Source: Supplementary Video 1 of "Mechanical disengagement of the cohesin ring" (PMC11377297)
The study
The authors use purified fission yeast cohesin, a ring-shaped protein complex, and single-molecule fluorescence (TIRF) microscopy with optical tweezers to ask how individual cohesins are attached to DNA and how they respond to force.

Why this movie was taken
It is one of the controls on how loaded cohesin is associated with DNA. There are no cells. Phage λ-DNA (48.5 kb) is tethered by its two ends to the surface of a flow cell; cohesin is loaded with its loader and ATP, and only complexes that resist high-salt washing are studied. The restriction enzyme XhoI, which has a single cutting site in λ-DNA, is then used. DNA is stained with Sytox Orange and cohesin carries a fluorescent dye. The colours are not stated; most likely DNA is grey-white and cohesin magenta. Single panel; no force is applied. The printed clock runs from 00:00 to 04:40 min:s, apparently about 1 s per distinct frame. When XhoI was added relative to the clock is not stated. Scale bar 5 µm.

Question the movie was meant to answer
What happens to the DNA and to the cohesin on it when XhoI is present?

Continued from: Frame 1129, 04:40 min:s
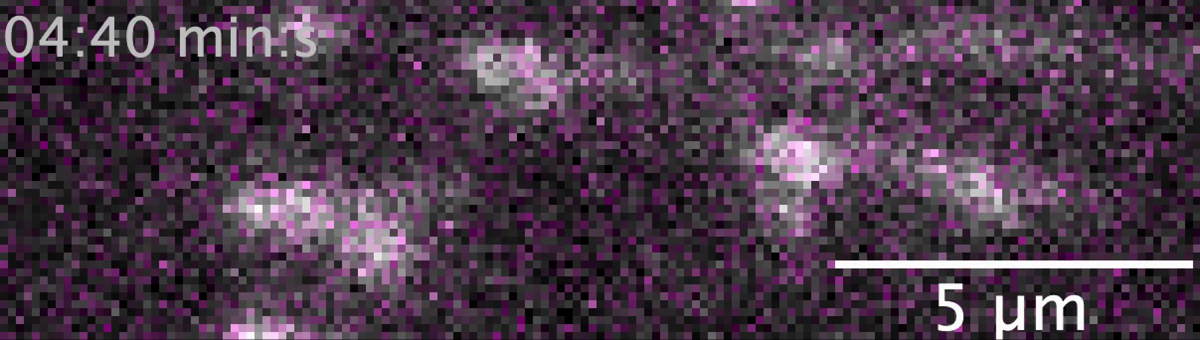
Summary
Cohesin loaded on λ-DNA behaves as expected of a ring encircling the duplex: it diffuses but stays on while both DNA ends are anchored. From 00:00 to 01:43 its DNA is intact, spanning probably about 8 µm. Cohesin is within about 1 µm of one anchor in some 70% of frames, where weak flow probably presses it, and makes brief trips of 1 to 2.7 µm along the strand and back (00:17, 00:53, 01:15, 01:35, 01:40). A neighbouring DNA is cut between 00:22 and 00:23. Between 01:43 and 01:44 cohesin's own strand disappears and two remnants appear together: a fragment carrying cohesin, trailing outward from the nearby anchor, and a compact piece near the far anchor. XhoI has probably cut here. Cohesin lies near the free end at 01:45, is back beside the anchor at 01:46 and mid-fragment at 01:47, and is gone by 01:48. The DNA remains tethered until 04:40, and no distinct cohesin spot returns. A slack, doubly held DNA nearby stays uncut.

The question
XhoI probably cuts the λ-DNA, and cohesin then leaves within about four seconds while its DNA fragment stays tethered. At 00:00 and 01:43 cohesin sits on DNA held at both ends; at 01:44 it rides a one-ended fragment; by 01:48, and still at 03:15 and 04:40, DNA remains without cohesin. This supports topological loading, because a complex gripping DNA directly should have stayed. The exit itself falls between two frames, so one-step bleaching is not excluded by this molecule, but cohesin had not dimmed in over 100 s, and the authors report in their review file that all 25 cohesins tested left after cleavage. Human cohesin in the same XhoI test left 89% of 104 DNAs, and also left when DNA broke spontaneously [PMC5167347]. The movie has no no-enzyme control, so the enzyme as the cause of the cut is inferred.

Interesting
Cohesin does not leave at the first approach to the free end. In the three seconds after the cut it goes from 2.7 to 3.8 µm from the anchor, back to about 0.5 µm, then to 2.3 µm, and vanishes with nearly 3 µm of DNA still beyond it. Reported diffusion of 1.7 to 3.8 µm²/s [PMC5167347] allows about 2 to 3 µm in a second, so sliding off between frames is plausible. I am fairly sure of the shuttle and less sure of the exit. Faster imaging of many molecules, with and without flow, would test it.

Cohesin lingers near the downstream anchor far more than the DNA itself is concentrated there. Flow is the simplest cause, as it pushes salt-resistant human cohesin to the ends of doubly tethered DNA [PMC5167347]; transient contacts or preferred sequences are alternatives. My confidence is moderate. Stopping or reversing the flow would separate them.

Cohesin's DNA overlaps the cut neighbour at 00:40 and probably at 00:45 and 00:59, and separates within about a second each time. Loaded cohesin may not readily capture a second duplex under these conditions. Confidence is low, since true contact is unproven and loader may be absent. Holding two DNAs together in quadruple-trap tweezers, with and without loader and ATP, would test this.

